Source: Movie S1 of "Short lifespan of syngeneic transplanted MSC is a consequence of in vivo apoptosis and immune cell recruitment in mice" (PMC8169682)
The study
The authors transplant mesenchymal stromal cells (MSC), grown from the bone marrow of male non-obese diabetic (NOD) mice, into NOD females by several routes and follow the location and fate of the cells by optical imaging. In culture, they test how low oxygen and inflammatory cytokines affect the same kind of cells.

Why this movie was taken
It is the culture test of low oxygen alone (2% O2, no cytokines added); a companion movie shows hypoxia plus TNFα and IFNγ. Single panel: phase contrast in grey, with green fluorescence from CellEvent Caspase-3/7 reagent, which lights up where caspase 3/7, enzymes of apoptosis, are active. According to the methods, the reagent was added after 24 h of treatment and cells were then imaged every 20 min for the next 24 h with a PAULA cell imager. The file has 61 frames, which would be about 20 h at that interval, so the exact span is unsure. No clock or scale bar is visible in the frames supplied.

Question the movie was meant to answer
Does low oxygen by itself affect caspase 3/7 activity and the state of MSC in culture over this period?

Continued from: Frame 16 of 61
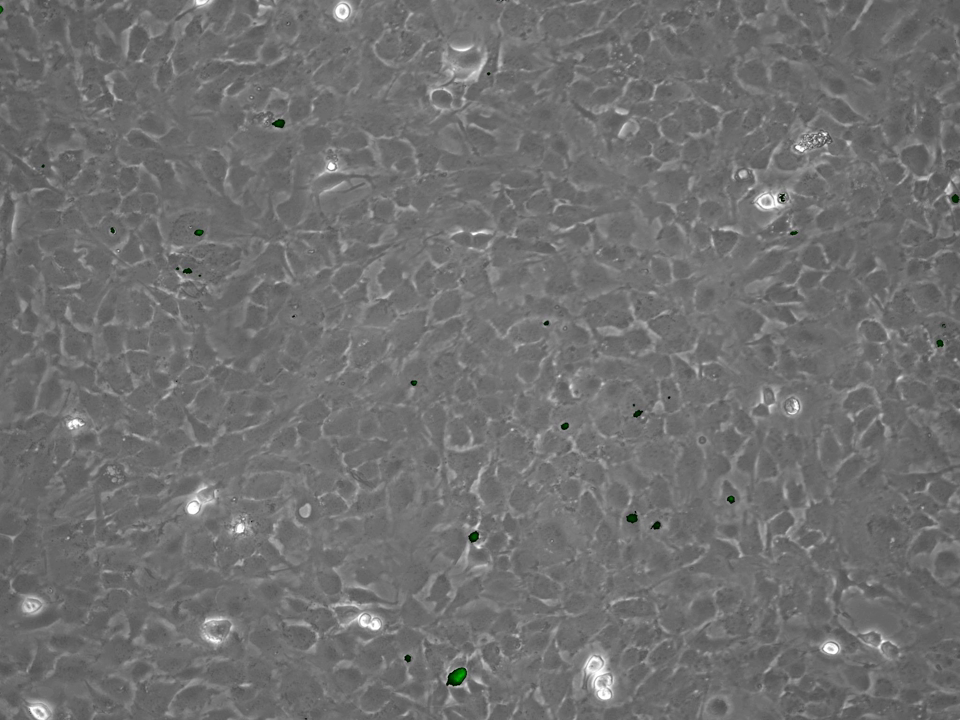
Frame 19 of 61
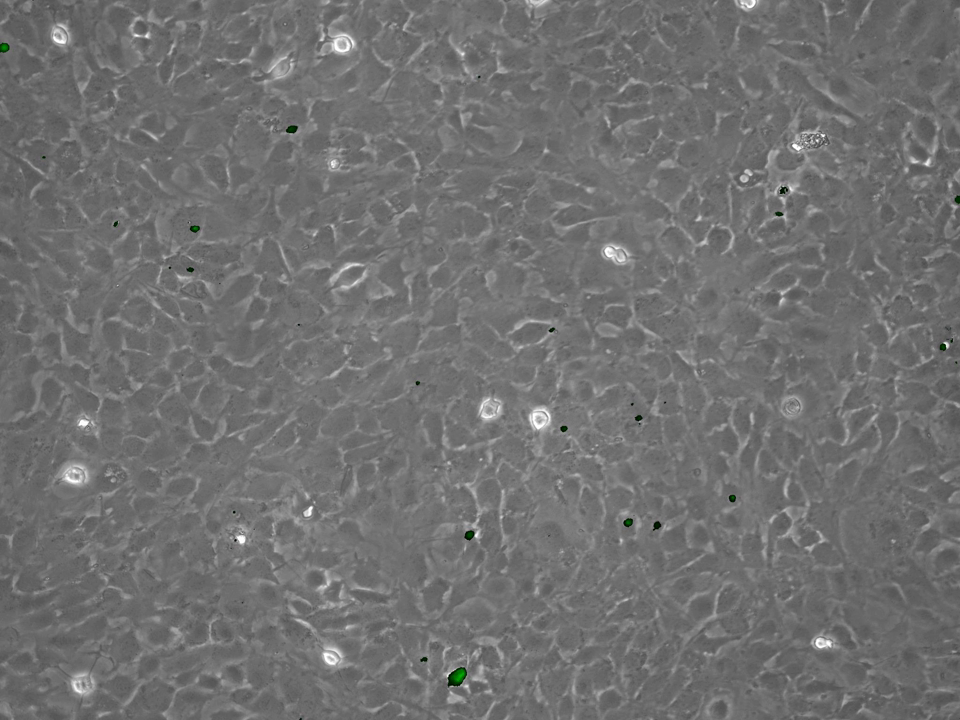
The sheet closes its small gap and keeps dividing at 2% O2. The hollow at lower right fills within one interval, probably by neighbours spreading back. A bright cell on its rim, round since before the gap opened, first shows a second lobe at frame 18 and is still rounded at the end, so it is slow, either in division or in dying. Near the top, a retracting cell rounds, splits and flattens over three intervals; cells at lower left and right of centre also divide and re-spread. Two new cells round up near the centre, one beside a CellEvent-positive body but itself unlabelled.

The blebbing cell left of centre, which I read as dying without caspase signal, now has a few tiny dark specks that look like the weakest positive fragments. It may therefore be a late, low-level caspase 3/7 case, though debris is possible. A nearby pale round body shrinks and turns irregular without signal. The stalled mid-right cell loses refractility, also unlabelled, which favours membrane failure over delayed mitosis. Otherwise, caspase activity remains sparse.

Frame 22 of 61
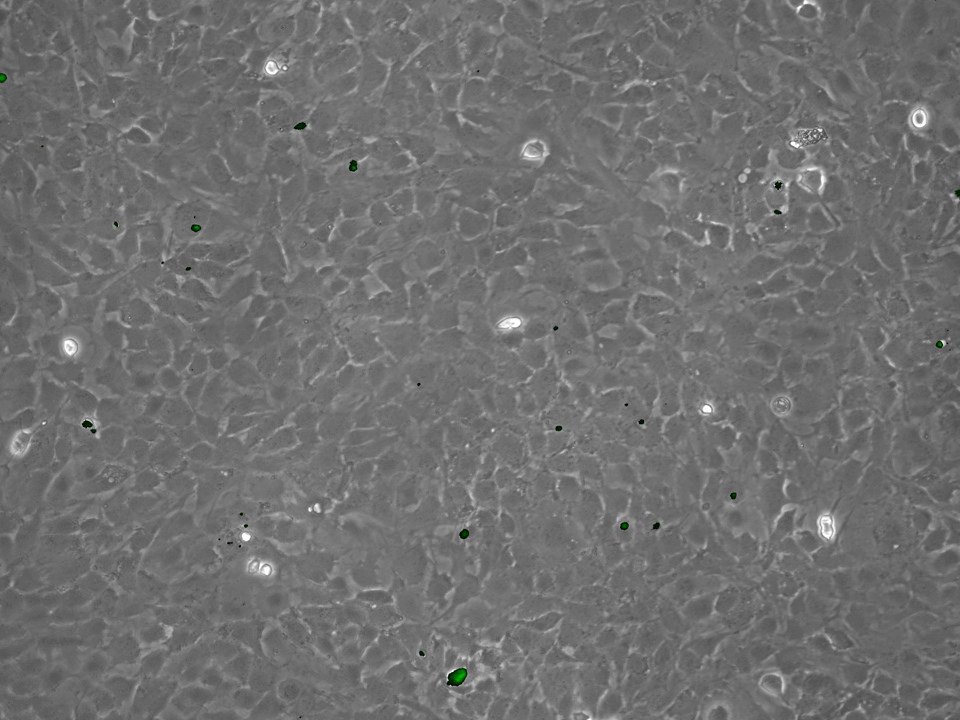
Two more cells switch on detectable caspase 3/7, both after they had already become small and refractile. At mid-left, the ragged product of an earlier division first shows a speck of CellEvent signal, then becomes a clearly positive, fragmenting body. This corrects my frame 16 suggestion that it was dying without caspase activity; signal simply came later. At upper left, a small bright body loses refractility, and a positive body appears almost in place, probably the same cell. The blebbing cell left of centre now has several positive specks, strengthening the late-caspase reading. A newly shrunken cell right of centre, and a blebbing one near the top left, remain unlabelled and may be early in dying.

Division continues at 2% O2: both central rounded cells flatten within one interval, while two neighbours just above them divide in succession. Deaths therefore remain isolated events within a cycling sheet, and the long-stalled mid-right cell stays unlabelled.

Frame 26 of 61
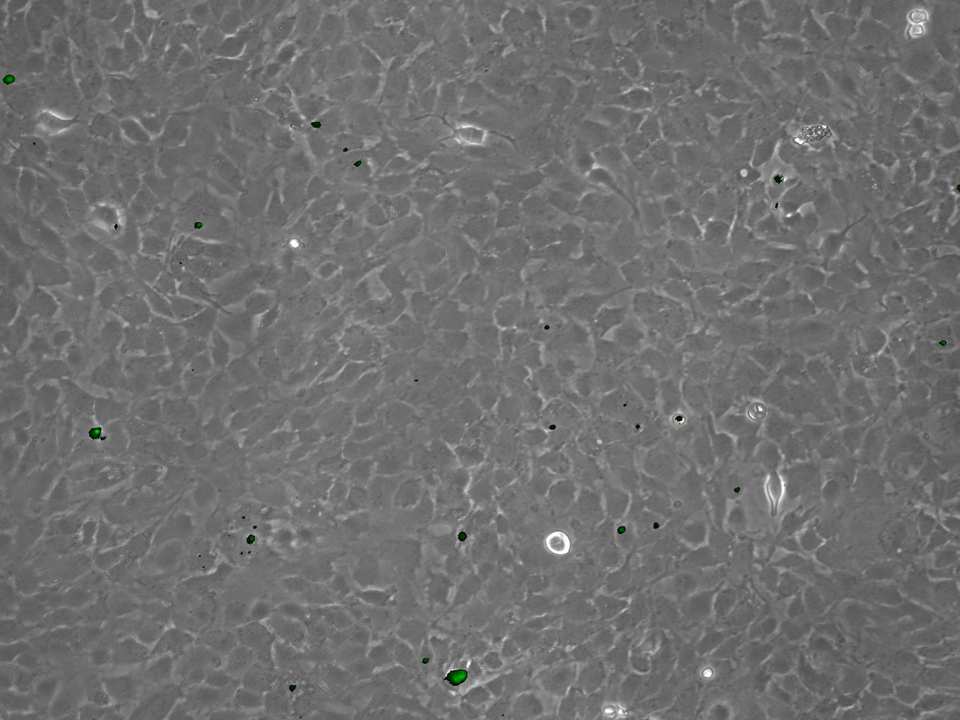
Apoptosis advances in cells that had already collapsed, confirming that shrinkage can precede detectable caspase 3/7 activity here. The small refractile cell right of centre, compact since frame 20, shows only a faint speck at frame 25, then clear CellEvent signal by frame 26. That lag is nominally close to two hours, though the dye needs time to accumulate. The bright core of the blebbing cell left of centre also becomes clearly positive, which settles it as a late caspase case. The mid-left body labelled by frame 22 enlarges its signal, fitting continued cleavage and dye binding. A positive speck at lower left appears without a visible precursor and could have drifted in. Blebbing alone is not decisive, because the blebbing cell near the top left separates into lobes and flattens by frame 25, as in division.

Division continues at 2% O2: at upper right a cell rounds, splits and re-spreads over successive frames, and another forms a doublet near the top corner. The large round cell right of centre retracts, then stays round for three frames, so it may be slow in mitosis. Two small refractile bodies remain unlabelled and may follow the late-caspase course; the stalled mid-right cell still shows no signal.

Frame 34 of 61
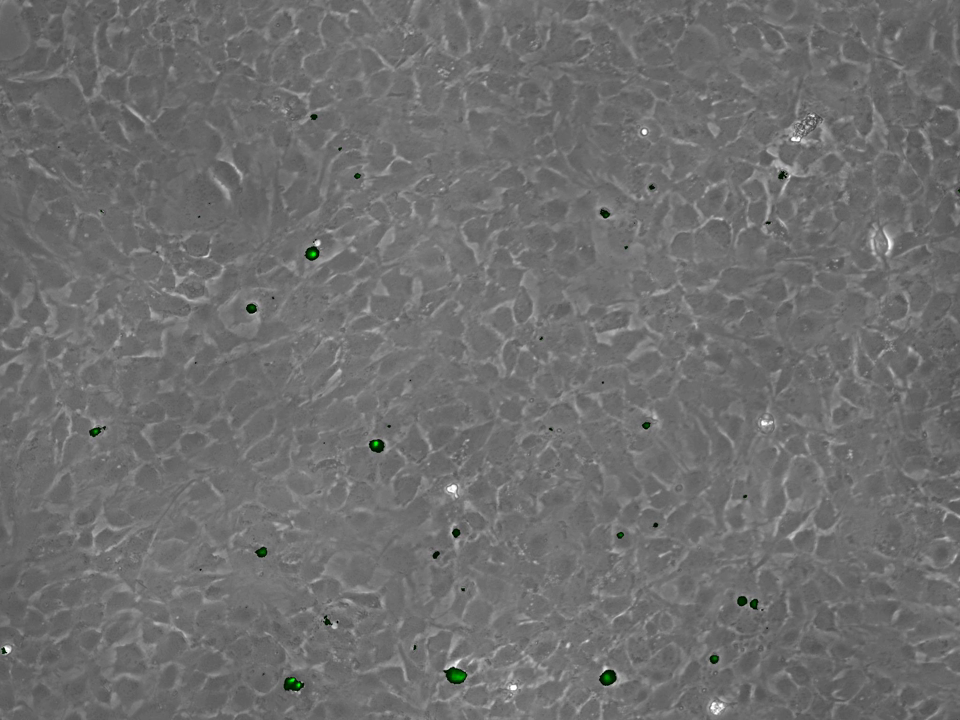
Apoptosis is now accelerating while division thins out, the first clear shift in balance at 2% O2. Both small refractile bodies flagged at frame 26 acquire CellEvent signal by frame 29. Two more collapsed cells left of centre, refractile by frame 27, turn positive at about frame 33, as does a touching pair at lower right. Shrinkage again precedes detectable caspase 3/7 activity, with a variable lag of several frames. The positive body right of centre brightens to about frame 31, then shrinks and dims, probably through breakup or dye loss, so positive counts miss some earlier deaths.

The large round cell I called possibly slow in mitosis splits at frame 27 and re-spreads. Several others are rounded then, but few by frame 34. Contact inhibition, nutrient depletion or prolonged hypoxia could explain this; without a normoxic culture they cannot be separated. The sheet remains continuous, and the stalled mid-right cell shrinks, still unlabelled.

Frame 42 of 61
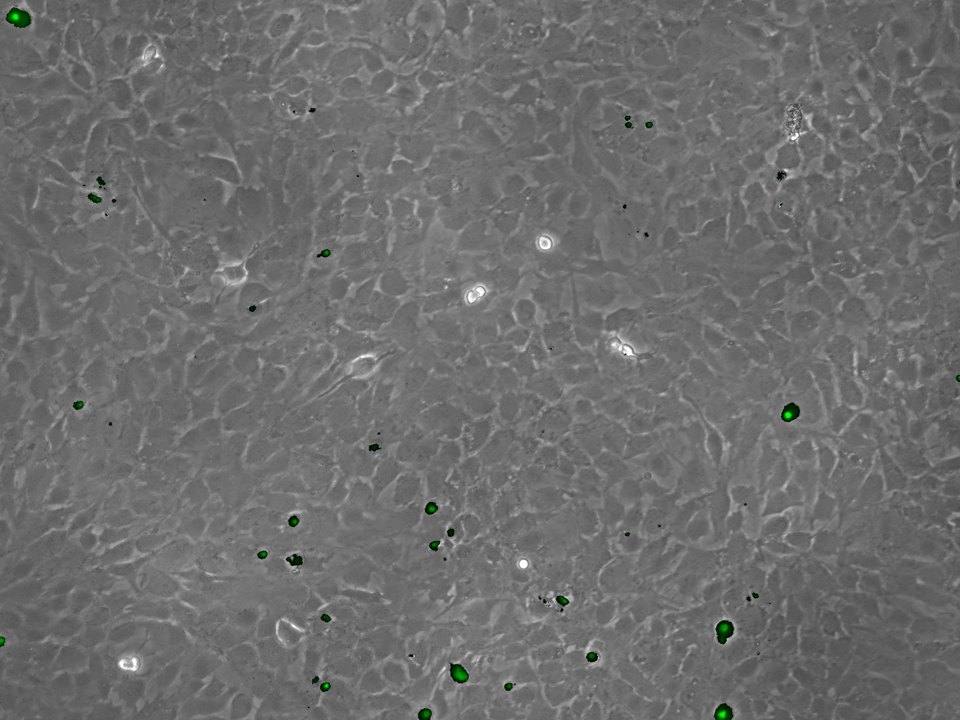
Apoptosis now recruits cells at its fastest rate so far, while division makes only a partial rebound. Separate labelled objects rise from about 23 at frame 35 to 35 at frame 42, and their total area nearly doubles. A burst of cells rounds across the upper half by frame 38; several become doublets at frame 39 and have flattened by frame 41. Cycling therefore persists in the crowded sheet at 2% O2, but even this burst holds fewer rounded cells than the first frames did.

The stalled mid-right cell contracts at frame 35, and a strongly CellEvent-positive body occupies its place by frame 36. It is probably the same cell, so this is late caspase-positive death, nominally 11 h after it appeared, rather than the caspase-negative decline I suggested; whether it was ever in mitosis is unknown. Other collapsed cells follow the same sequence, including ones below centre, at lower left and at lower right, with lags of one to about six intervals. Near the top, a small refractile body gives way to several positive fragments. Older bright bodies left of centre shrink and break up, so fragmentation and loss both distort the count. The granular upper-right cell remains unlabelled.

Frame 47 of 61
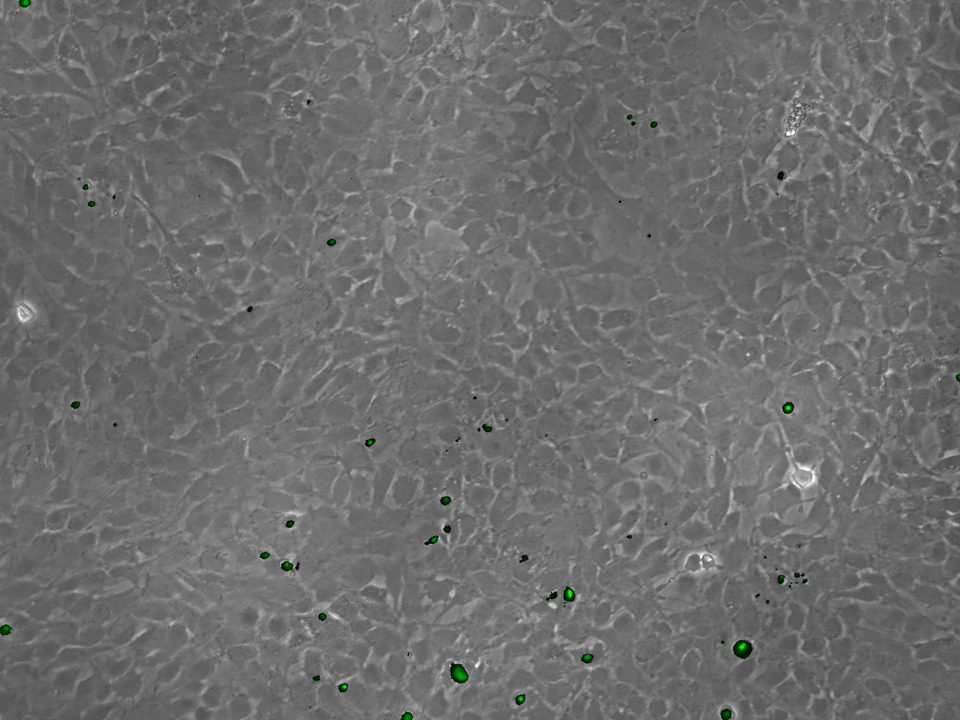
Division at 2% O2 falls from the burst I described at frame 42 to another low. Most cells caught in that burst finish first: the doublets near the centre flatten by frame 43, the round cell beside them splits and re-spreads, and two retracting cells to their left round up, divide and rejoin the sheet by frame 44. Entry into mitosis continues more sparsely, with one dividing pair and two rounded cells at the end, so this may be partial synchrony rather than arrest.

Apoptosis adds a few cells without spreading. The compact refractile body below centre, collapsed since about frame 36, gains CellEvent signal within one interval, then becomes a small dim remnant. Positive fragments appear near the centre and at lower right from about frame 45. At lower right, a small refractile body seen at frames 43–44 probably becomes one of them, so collapse came first there; the other fragments lack a refractile precursor, so rapid collapse in place, or drifting or scattered debris, could explain them. A body below centre brightens, while the one replacing the stalled mid-right cell shrinks, probably as it disintegrates. The sheet stays continuous, and the granular upper-right cell remains unlabelled.

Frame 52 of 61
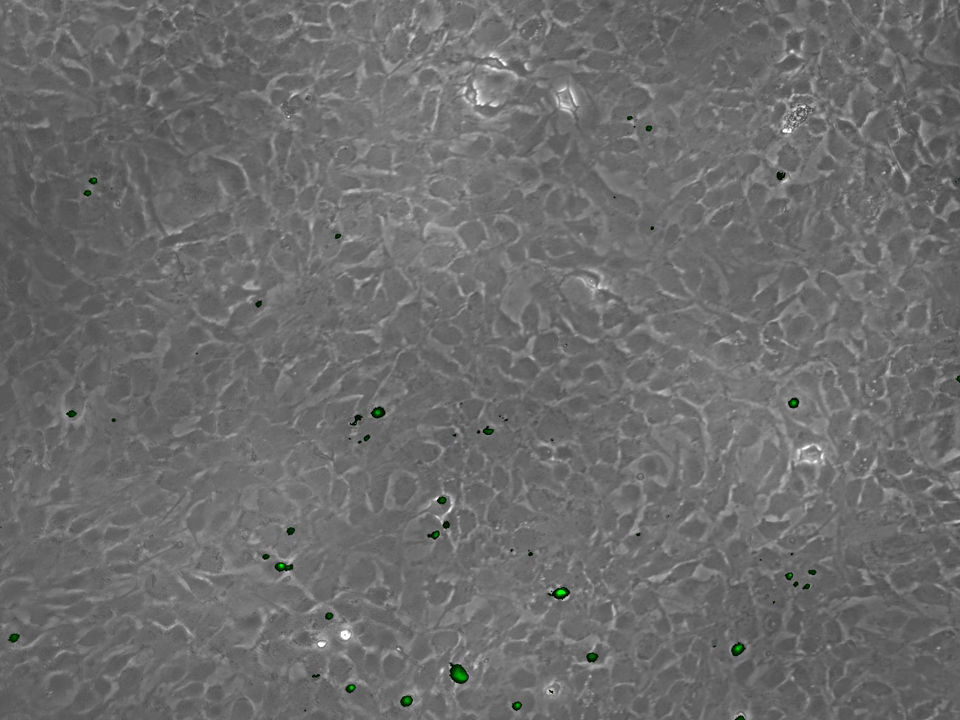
The stromal cells resume dividing after the low at frame 47, with entry staggered rather than one synchronous burst. The right-hand cell with a long retraction fibre rounds fully, becomes a doublet at frame 49 and re-spreads. At upper right another cell is round at frame 50, two-lobed at 51 and back in the sheet by 52. Two neighbours near the top stay contracted on retraction fibres for two frames, move apart, then flatten around a small gap by frame 52, while a cell to their right newly turns angular. The mitotic and re-adhesion machinery therefore still works at 2% O2.

One apoptosis left of centre is unusually well timed: a compact refractile body appears at frame 49, shows the first weak CellEvent signal inside it at 50, is wholly positive by 51 and brighter at 52, with positive fragments nearby. Collapse thus preceded detectable caspase 3/7 activity by only about one interval. At lower left, a retracting cell becomes a pair that shrinks to small refractile bodies, still unlabelled; these may be dying daughters or pieces of one cell. The large positive body at lower right shrinks and dims, so the count hardly rises.

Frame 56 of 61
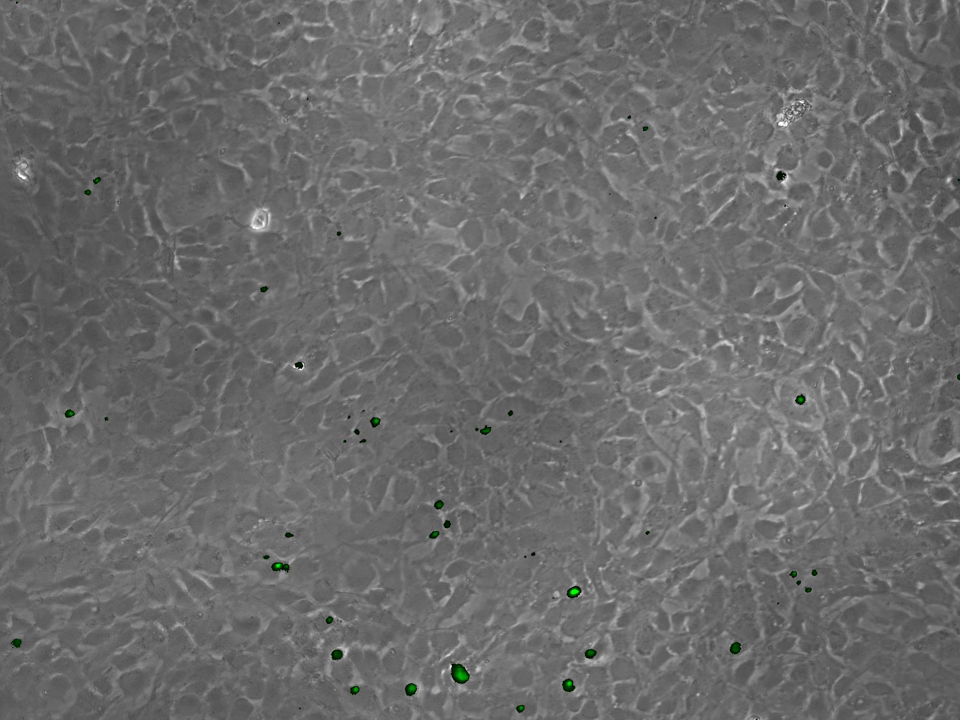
Apoptosis claims three more isolated cells, again with collapse first and detectable caspase 3/7 activity after. Both refractile bodies at lower left, unlabelled at frame 52, gain CellEvent signal by frame 53; the larger brightens to about 55, and the smaller is gone by 54. This confirms death there, though whether the two bodies were daughters or pieces of one cell stays open. A small granular body near the lower edge, with only a trace of signal at 52, is clearly positive by 53. Left of centre, a compact body appears in the spread sheet at frame 54, shows a first speck of signal at 55 and is clearly labelled by 56, so here the lag is one to two intervals.

Division continues at a low rate. The angular cell near the top becomes a doublet at frame 53 and flattens by 54, and the mid-right cell rounds and rejoins the sheet by 55. Only two rounded cells, both on the left, remain at frame 56, and one of them is breaking into blebs. Older positive bodies are shrinking or breaking up, and the granular upper-right cell is still unlabelled. The sheet stays continuous at 2% O2.

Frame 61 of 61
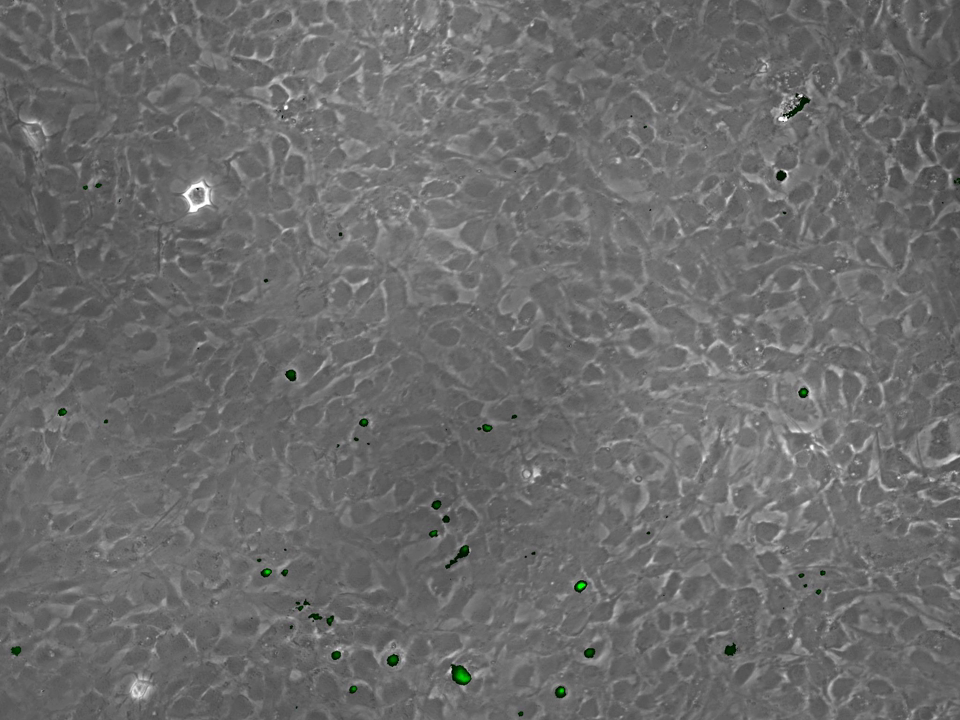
Two abrupt caspase-positive events appear as the movie ends, but apoptosis stays confined to single cells in a continuous sheet. A cluster of CellEvent-positive fragments forms at lower left by frame 59, and an elongated, breaking body below centre by 60; neither shows a refractile precursor, so collapse between frames or arriving debris could explain them. The weakly positive body left of centre becomes rounded and more strongly labelled. The granular upper-right cell again shows a weak streak of signal, from 57 to the end, for the first time since the first frame; it is probably a long-dead cell near the detection limit. At the left edge, the blebbing cell collapses to a small refractile body by 57 and fades without signal.

Division is sparse but still completes. A cell above centre rounds at 58 and is two flat daughters at 59; one at right retracts at 58, is a doublet at 59 and re-spreads at 60. The round upper-left cell flattens by 57, and another there contracts on retraction fibres from 59, entering mitosis or dying.

Overall, most MSC survive and some cycle at 2% O2 while scattered deaths accumulate; without normoxia, hypoxia's contribution to them remains unknown.

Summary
The MSC form a nearly confluent sheet, held spread by adhesion and cytoskeletal tension, and it stays continuous at 2% O2 over a nominal 20 h after the first 24 h of treatment. Cells keep cycling: they round up, become doublets and re-spread, often within two or three intervals. Division thins, however. Large rounded cells number about 12 per frame in frames 1–10, one to three near frames 31–34 (10–11 h), up to 8 in a burst at 37–39, and about two from frame 44 on. Falling phase contrast may exaggerate the early part of this decline.

Death runs alongside in single cells. Many shrink first, gain CellEvent signal as caspase 3/7 becomes detectable, then fragment. Separate labelled objects number 15 at frame 1, stay near 20 until frame 35 (11 h), rise to 35 by frame 42 (14 h), then hold at about 33–40. Their total area peaks at 42–43 and then falls, so new deaths are offset by dimming and breakup. The count includes fragments and persistent bodies. Nearly all the net gain lies in the lower half of the field, from 6 to 30 objects, while the upper half goes from 9 to 6.

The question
The movie answers partly. It shows that 2% O2 without added cytokines is compatible with survival of most MSC: the sheet remains spread, cells still complete division at 38–41, 49–52 and 58–60, and no wave of caspase activation crosses it. The companion culture with TNFα and IFNγ in hypoxia makes this plain: by the same measure, labelled objects go from 16 to over 400 by its frame 21, evenly across the field. The two cytokines together also cause caspase-dependent apoptosis in mouse osteoblasts (PMC6109523). In other work BMSC below 3% O2 proliferate well, and reports of hypoxic death may reflect serum deprivation (PMC6800910).

Scattered caspase 3/7 activity does accumulate, with traceable new cases at 8, 22, 26, 29–33, 36–43 and 50–56. Whether hypoxia causes these deaths cannot be decided: no normoxic control is shown, imaging begins after 24 h, and medium depletion, crowding or imaging stress could contribute. Their concentration in one half of the field hints at a local factor as well as oxygen. Spread cells may be altered in ways not visible here.

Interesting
Collapse often precedes detectable caspase 3/7 activity, by about one interval at 49–50 and 54–55, three at 50–53, and five to seven in several cells at 20–43. Shrinkage may begin upstream, or dye may need to build up past the display threshold. In stressed retinal-line cells, shrinkage tracked an earlier Ca2+ rise, with caspase 3/7 activation following (PMC2956638). The order is fairly certain, the cause is not. A FRET caspase sensor with annexin V, with and without a pan-caspase inhibitor, would separate these.

A mid-right cell stays round from frame 3 to 35 (nominally 11 h), while neighbours divide, and a positive body replaces it by 36. This could be death after mitotic arrest, but the cell is granular from its first appearance over an intact sheet, so it may have been a loose, already damaged cell; confidence in arrest is low because chromatin is unseen. Histone-H2B imaging and a spindle-checkpoint inhibitor would test it, in hypoxia and normoxia.

A large positive body below centre persists from frame 1 to 61 at nearly constant size, apparently not cleared. Mouse marrow MSC can engulf apoptotic cells, but non-professional phagocytes generally have limited capacity (PMC10349065), so uptake may be slow here, or the body may already lie inside a neighbour. Persistence is well supported, its meaning is not. Feeding pH-sensitive labelled apoptotic cells at both oxygen levels would test uptake.

